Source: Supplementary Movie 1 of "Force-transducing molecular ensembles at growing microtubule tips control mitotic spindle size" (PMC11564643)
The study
The authors build an artificial spindle from purified parts (no cells). Stabilised microtubule seeds are tethered to two plastic beads (2 µm across), each held in an optical trap, so that microtubules grow out from each bead and mimic two spindle poles. Minus ends are blocked with CAMSAP3, so growth is only at plus ends. The traps measure force between the beads while confocal images are taken in three colours.

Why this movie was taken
It shows the assay with the minus-end directed motor HSET (10 nM in the movie description; the methods list 20 nM) and no tip tracker EB3 named in the description. Tubulin carries Alexa 647 and the HSET construct mCherry; the CAMSAP3 construct carries mGFP. The supplied text does not say which of magenta, green and blue shows which. The printed clock runs from 00:00 to 06:00 min, apparently about 10 s between distinct frames. Scale bar 2 µm.

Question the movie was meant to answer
With HSET present, do microtubules from the two beads interact, and does the distance between the beads change over time?

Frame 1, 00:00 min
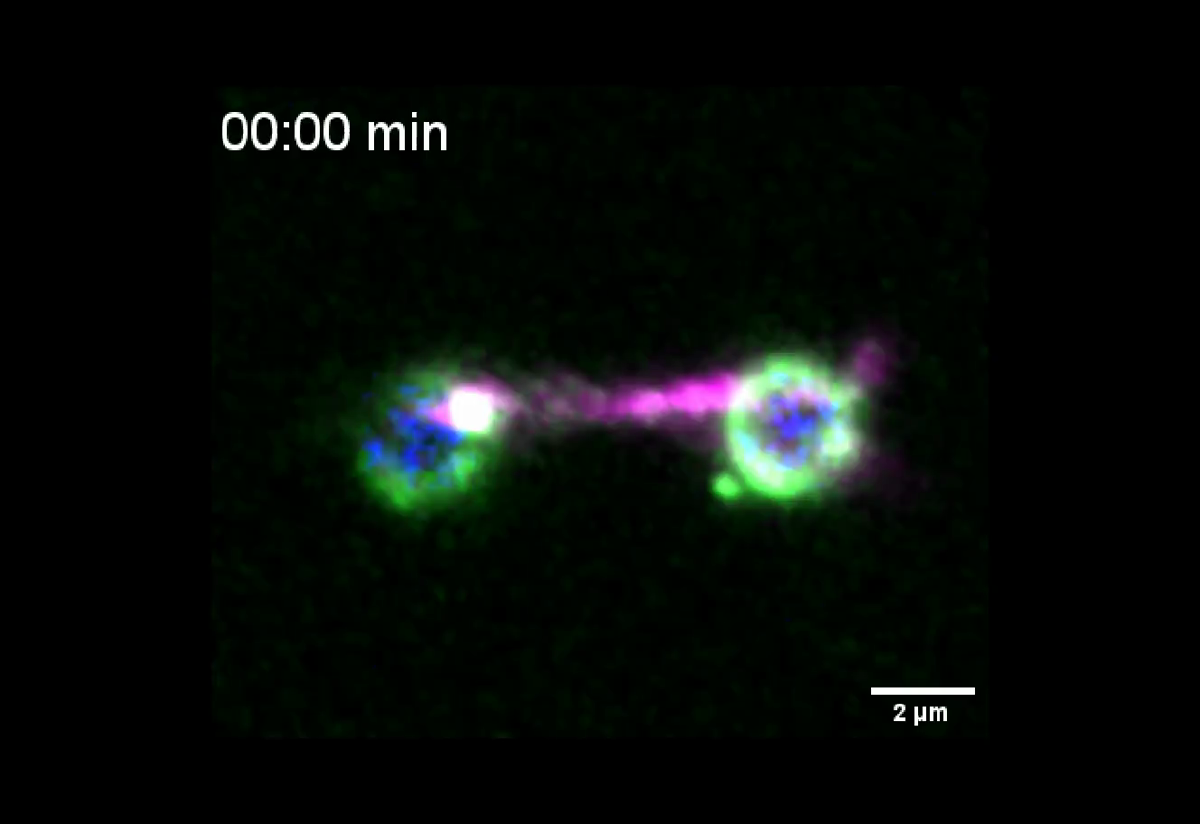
This is a stripped-down spindle in which two beads stand in for the poles. Stabilised seeds anchor microtubules to each bead, and CAMSAP3 blocks their minus ends, so tubulin adds only at plus ends, which grow outward and can meet in an antiparallel overlap. HSET, a kinesin-14, walks toward minus ends while its tail holds a second microtubule. In other reconstitutions it bundles and slides filaments (PMC6037785); in an antiparallel overlap that would draw the poles together. The experiment asks whether HSET alone can link the two arrays and pull the beads inward against the traps, which act as springs.

At time zero the beads sit about 7 µm apart centre to centre, and filamentous material, probably a microtubule bundle, already spans the gap. It is dense beside one bead and thins toward the other, as expected if most filaments grow from the first bead and fewer meet or reach the second. Short fibres also leave the first bead on its far side, like astral microtubules. The signal that coats both beads and lies faintly along the bridge is most likely HSET, because in the study's recording with denser seeds it spreads along whole microtubules, whereas a third signal stays on the beads and may be CAMSAP3. The intense spot where the bridge meets the second bead would then be motor clustered with microtubules. Filament polarity is not visible, so an antiparallel overlap is plausible but unproven, and one frame cannot show pulling.

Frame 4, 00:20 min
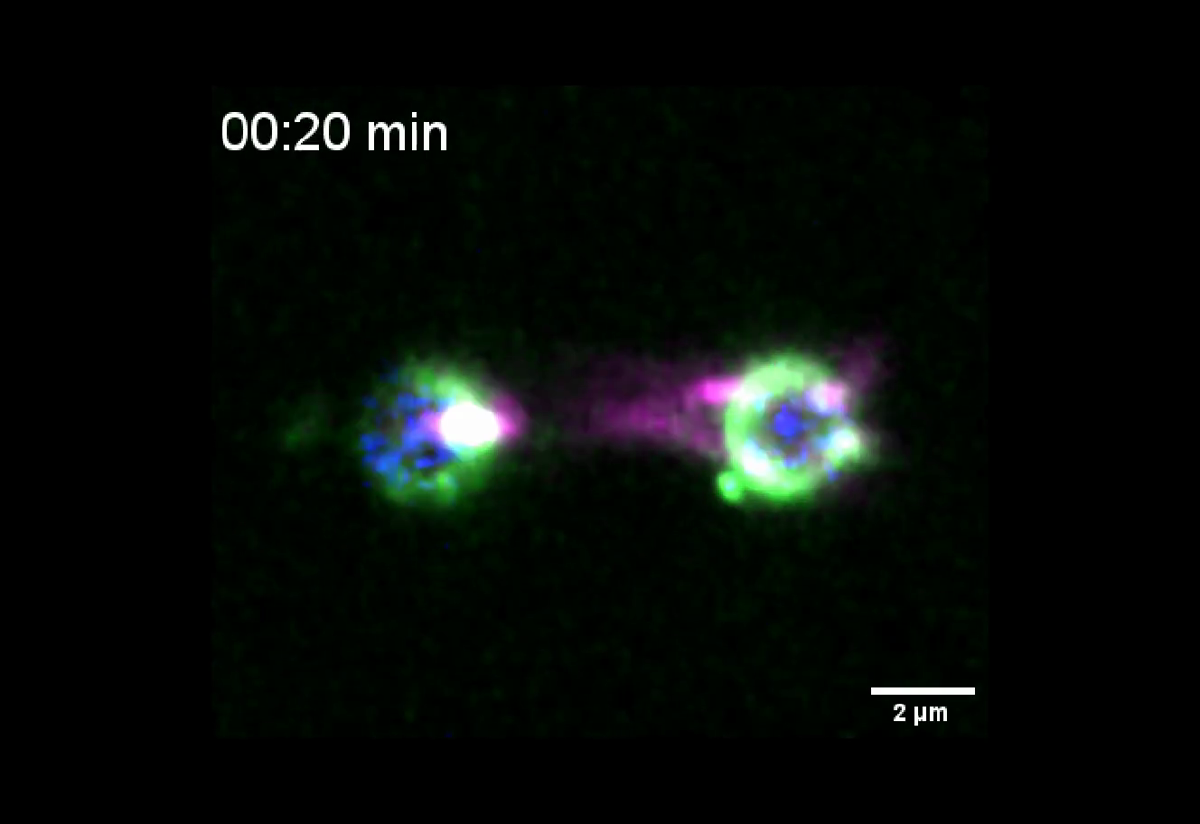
The link between the poles weakens over these 20 s, with no clear inward pull: the beads stay about 7 µm apart, any difference being within measuring error. The filamentous bridge fades progressively, most of all beside the second bead, where a nearly empty gap opens. Near the first bead the dense strand shortens to a bright stub and dimmer filaments spread into a broader fan. Plus-end catastrophe and shrinkage, or loss of crosslinks so that bundled filaments splay, could each explain this; so could filaments swinging out of the confocal plane, so complete detachment is not shown.

Meanwhile the overlapping-signal cluster on the second bead grows, extending toward the gap by 10 s and then lying more nearly on the line between the beads. HSET may be gathering filaments there by minus-end-directed transport. The shift suggests that the bead rotated in its trap or the cluster swung on its attachment, through tension or thermal motion.

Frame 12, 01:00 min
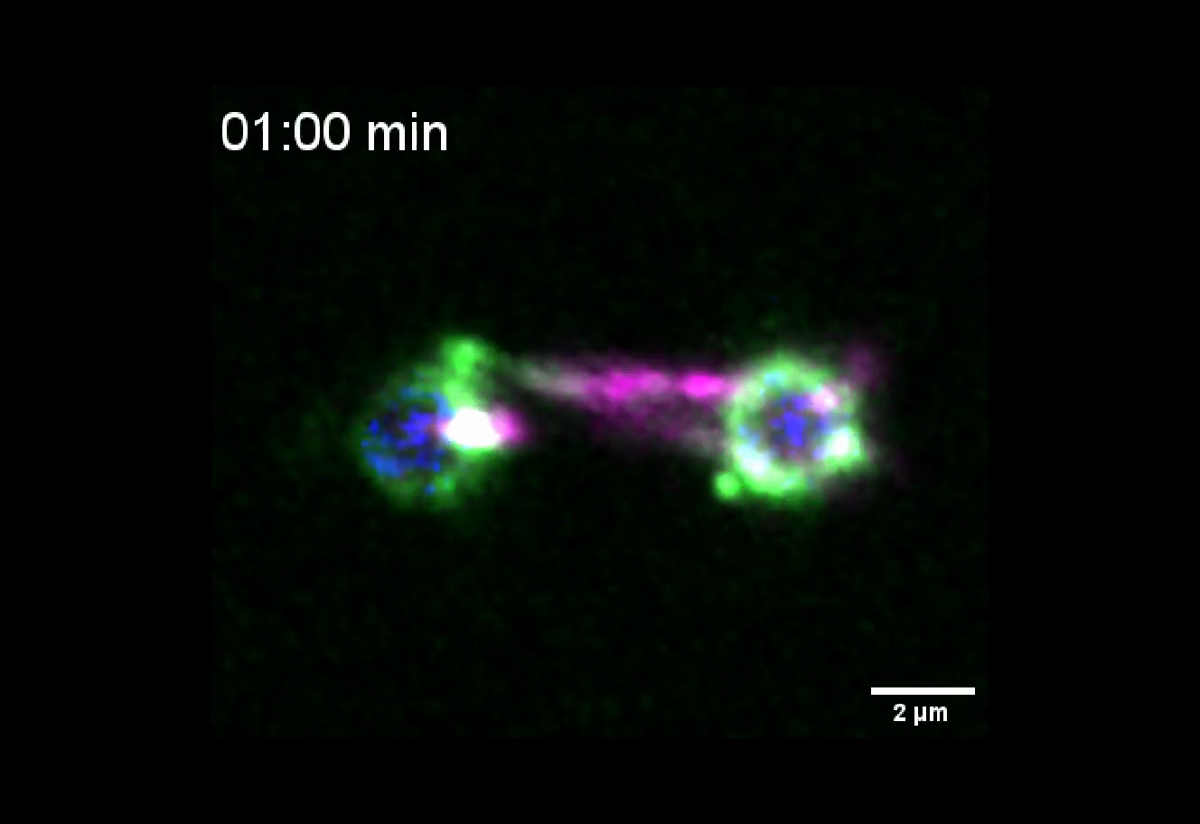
The microtubules from the first bead regain reach across the gap and then gather into a tighter bundle, so the fading seen earlier was not lasting loss of the bridge. Until 00:50 they remain a diffuse fan, with faint material extending toward the second bead. By 01:00 much of it has condensed into a dense strand along one edge of the fan, within a single 10 s step. Regrowth from plus ends probably supplies the reach, but so fast a change fits lateral zippering better, perhaps by HSET crosslinks, or filaments swinging into focus.

The strand now points to a knob newly visible on the second bead's shoulder, and the signal seen in the knob also overlaps the strand's far end. This suggests a new contact with bead-bound or aggregated protein, though a firm attachment is unproven. The bright cluster holds its place, arguing against whole-bead rotation. Bead spacing stays near 7 µm, so bundling has not yet produced measurable inward movement.

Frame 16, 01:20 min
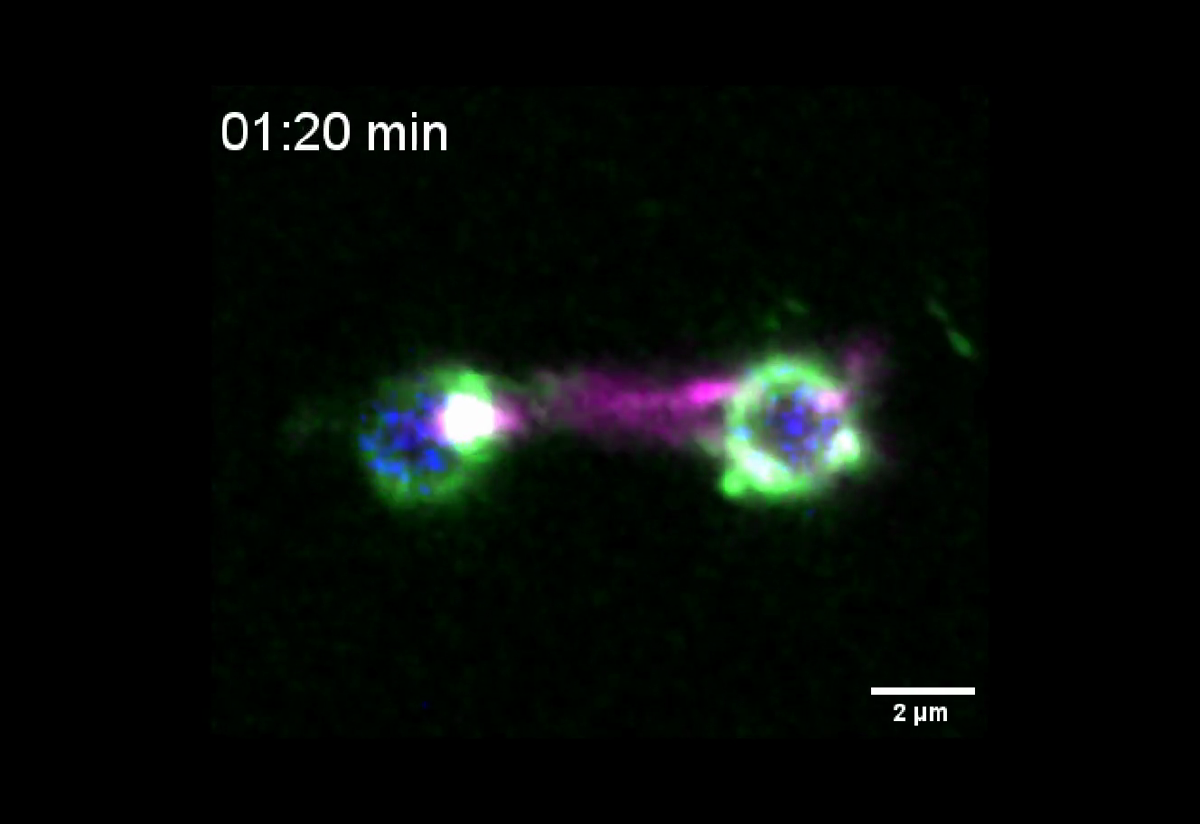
The material on the second bead draws together, and the first bead's microtubules now face it across a narrower gap. The shoulder knob collapses toward the bright cluster by 01:10. By 01:20 the cluster has shifted roughly 0.4 µm toward the knob and rounded up, leaving the two merged or overlapping. Because they approach each other, simple in-plane rotation of the bead cannot explain this. HSET crosslinking filaments and walking to their minus ends could gather such material at a pole, but swinging on flexible tethers or bead tilt could also contribute.

The bundle persists at 01:10, then loosens into a broad, even band by 01:20, staying dense only at its root on the first bead. Its faint far end now meets the cluster's flank rather than the knob, so the contact suggested at 01:00 was either short-lived or carried along with the knob. Lateral crosslinks are therefore probably weak or reversible. Bead spacing remains near 7 µm: the arrays may touch, but any pull is too small to move the trapped poles visibly.

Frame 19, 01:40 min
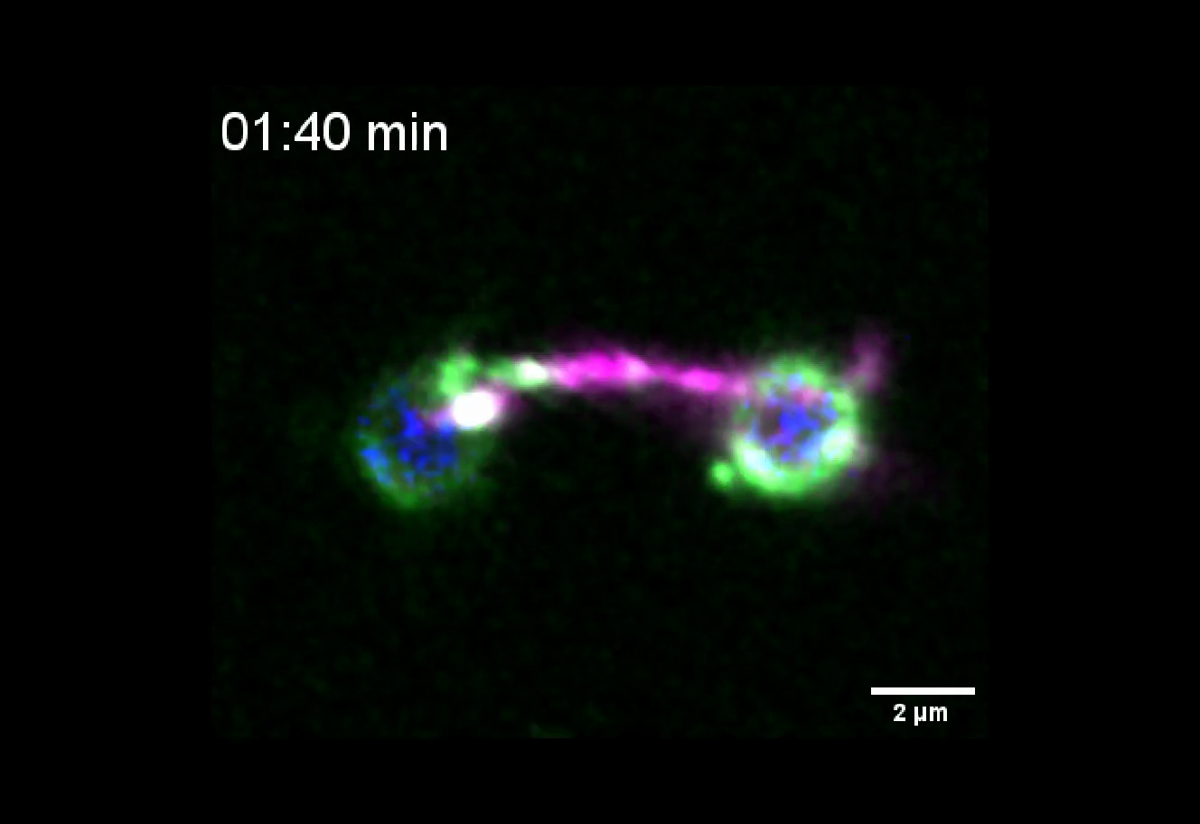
The two arrays now form their most continuous link so far, made by microtubules gathering sideways more than by growing. At 01:30 the first bead's filaments were still a dim, spread band with little reaching the second bead. Ten seconds later they form a dense strand across the gap. Tubulin addition, typically a few micrometres per minute at most in vitro, is too slow for this, so HSET crosslinks probably zippered existing filaments together, perhaps as they swung into focus.

Near the second bead the strand carries a spot of overlapping signals, then continues in the bead-coat signal toward the shoulder knob. This could be second-bead filaments overlapping the first bead's bundle, or protein-coated material drawn off the bead; polarity remains unseen. The knob is again separate from the cluster, so at 01:20 they had overlapped rather than fused permanently. The cluster looks smaller, though it may have tilted out of focus.

The link arches instead of running straight, and the beads stay about 7 µm apart, so it is probably not yet under strong tension.

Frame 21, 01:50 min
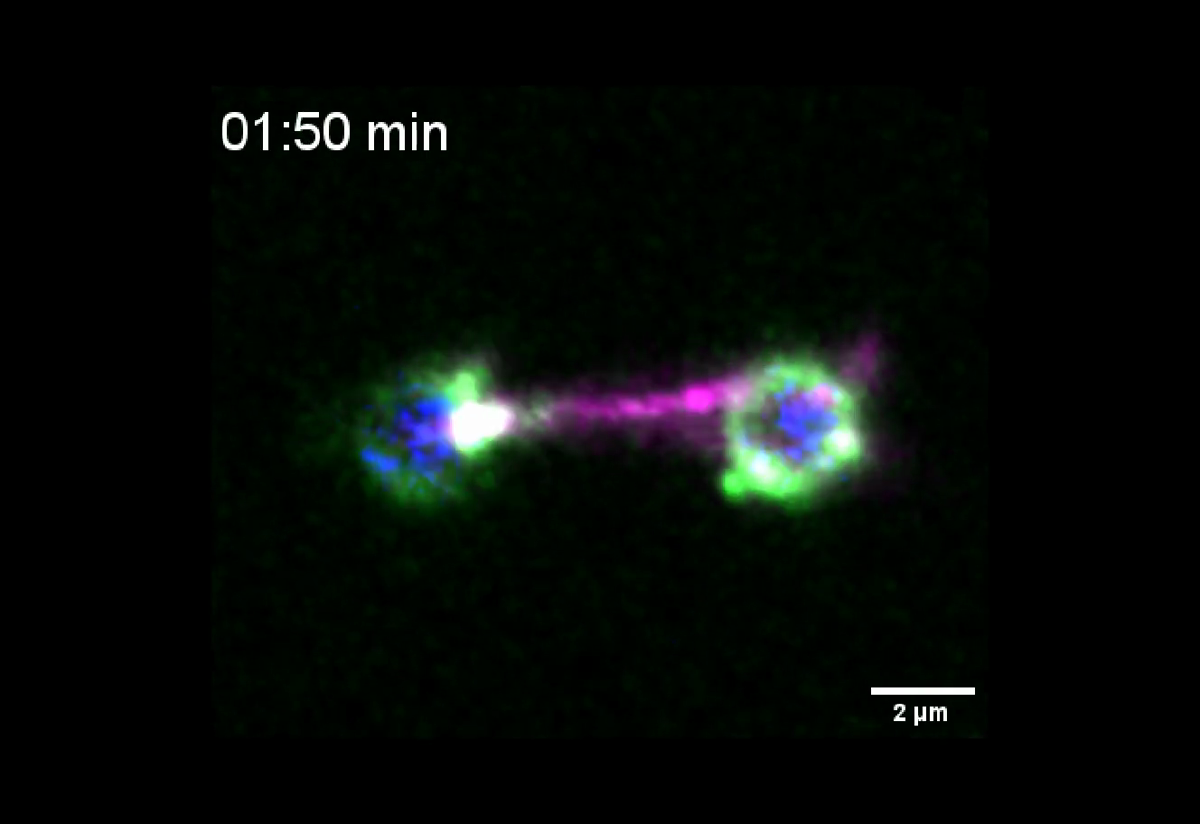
The link between the poles straightens within 10 s. The microtubule strand that arched at 01:40 now runs almost directly from the first bead into the tip of the second bead's cluster, which has shifted toward the line joining the beads and lengthened into the gap. Sideways pull from HSET crosslinks could take up slack this way, but so could the strand simply swinging. The traps would register tension well before spacing visibly changed, and the beads remain about 7 µm apart.

The bright overlapping spot on the strand is gone, leaving a faint patch near the larger cluster. It may have joined the cluster, a move of roughly 1 µm or less in 10 s. That would be broadly compatible with HSET carrying material toward minus ends on the second bead's filaments, although collapse of the slack link or a focus change could produce the same result.

The strand is also dimmer and thinner, especially beside the cluster, so the straighter link is not clearly a stronger one.

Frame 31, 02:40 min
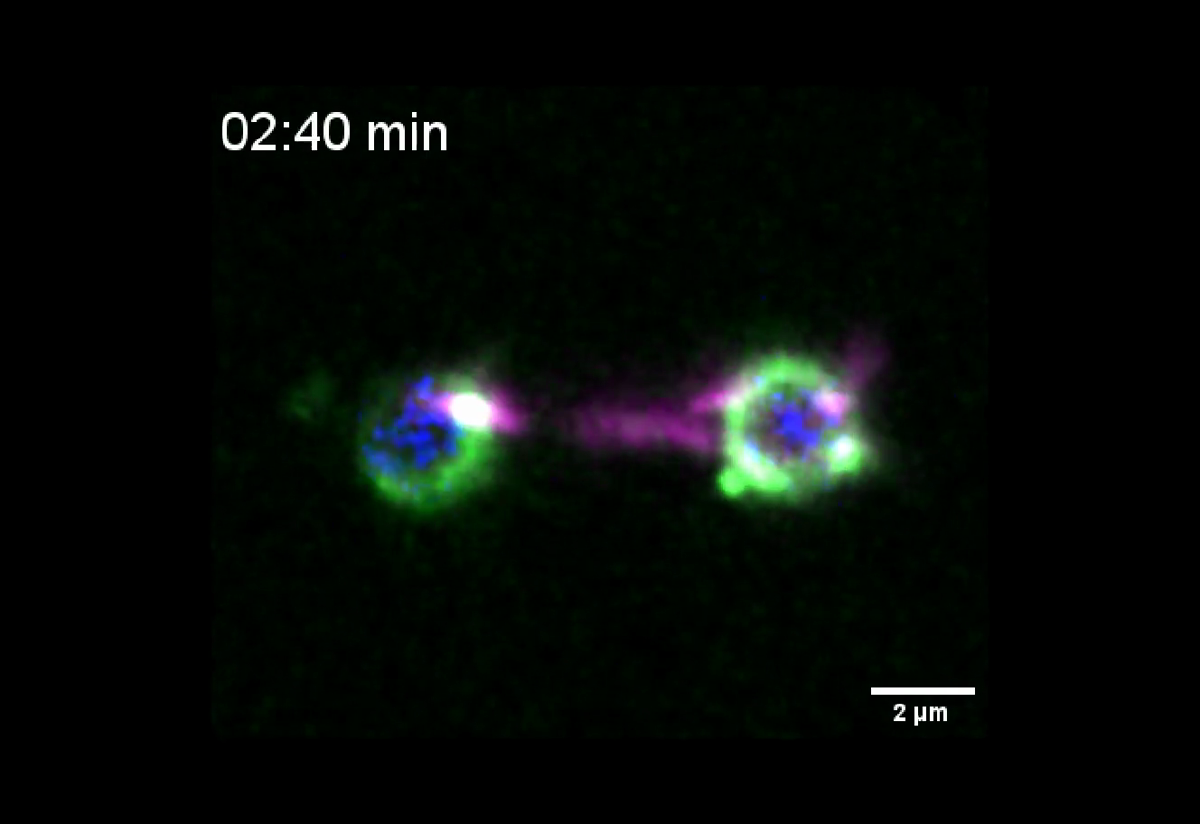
The link between the poles loosens and opens rather than tightening. The first bead's dense strand frays and dims, and its filaments retreat toward their bead or drop out of focus. By 02:30 almost no microtubule signal crosses about 1 µm beside the second bead, and the gap remains at 02:40. Plus-end shrinkage combined with loss of HSET crosslinks would explain this, though I cannot separate them here.

From 02:10 the second bead's short microtubule stub, which already pointed into the gap during the first minute, stands clear again, roughly 0.5–0.8 µm long. Because it returns with much the same reach, it is probably this pole's own short aster, uncovered as the bridge left, rather than a remnant torn from the bridge.

The shoulder knob gains overlapping signal by 02:20, then within the last 10 s knob and cluster give way to one compact spot of about half the former overlap area. Bead roll or tilt, or release of protein, explains that better than motor transport. In the same step the old strand's root dims, and the first bead's remaining filaments lie nearer the line between the poles, displaced by up to 0.5 µm close to that bead. The array is therefore being rearranged, not just lost. Spacing stays near 7 µm, so contact so far has been transient, with no visible pull on the poles.

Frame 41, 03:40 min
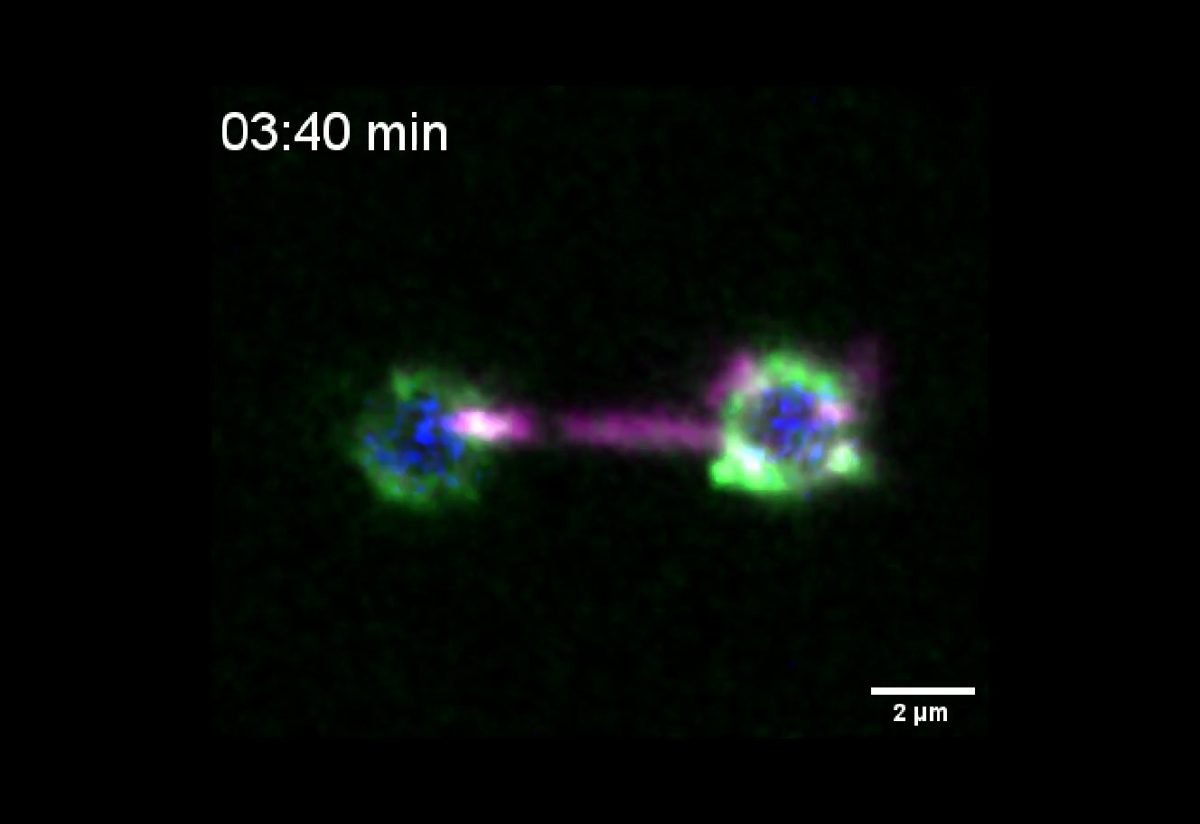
The two poles line up into a steadier axis, although the link between them stays interrupted. By 02:50 the first bead's frayed microtubules have narrowed into one straight bundle, while the side branch, the root of the earlier strand, ends up against that bead's shoulder. In that first 10 s the coat signal on the bundle, most likely HSET, nearly doubles while tubulin rises by only about a quarter. Motors have therefore probably loaded onto the bundle and hold it together, since it keeps its shape for the next 50 s, unlike the earlier contacts that came and went.

The second bead's cluster and stub shift about 0.3 µm toward the line between the beads and point straight at the bundle. Light tension through a few filaments too faint to see could turn the bead this way, but so could chance rotation or a stiff bundle lying nearby. The cluster also shrinks to about half its bright area by 03:40, stretched along that line. The first bead's coat hardly fades meanwhile, so general bleaching is not enough; HSET release or a move out of focus is likelier.

The dim gap narrows from about 1 to 0.6 µm without closing, a pace that plus-end growth could supply, so a dense antiparallel overlap there is still unlikely. The first bead turns slowly, by some 5–9°. Spacing stays near 7 µm: alignment has not become visible inward pulling.

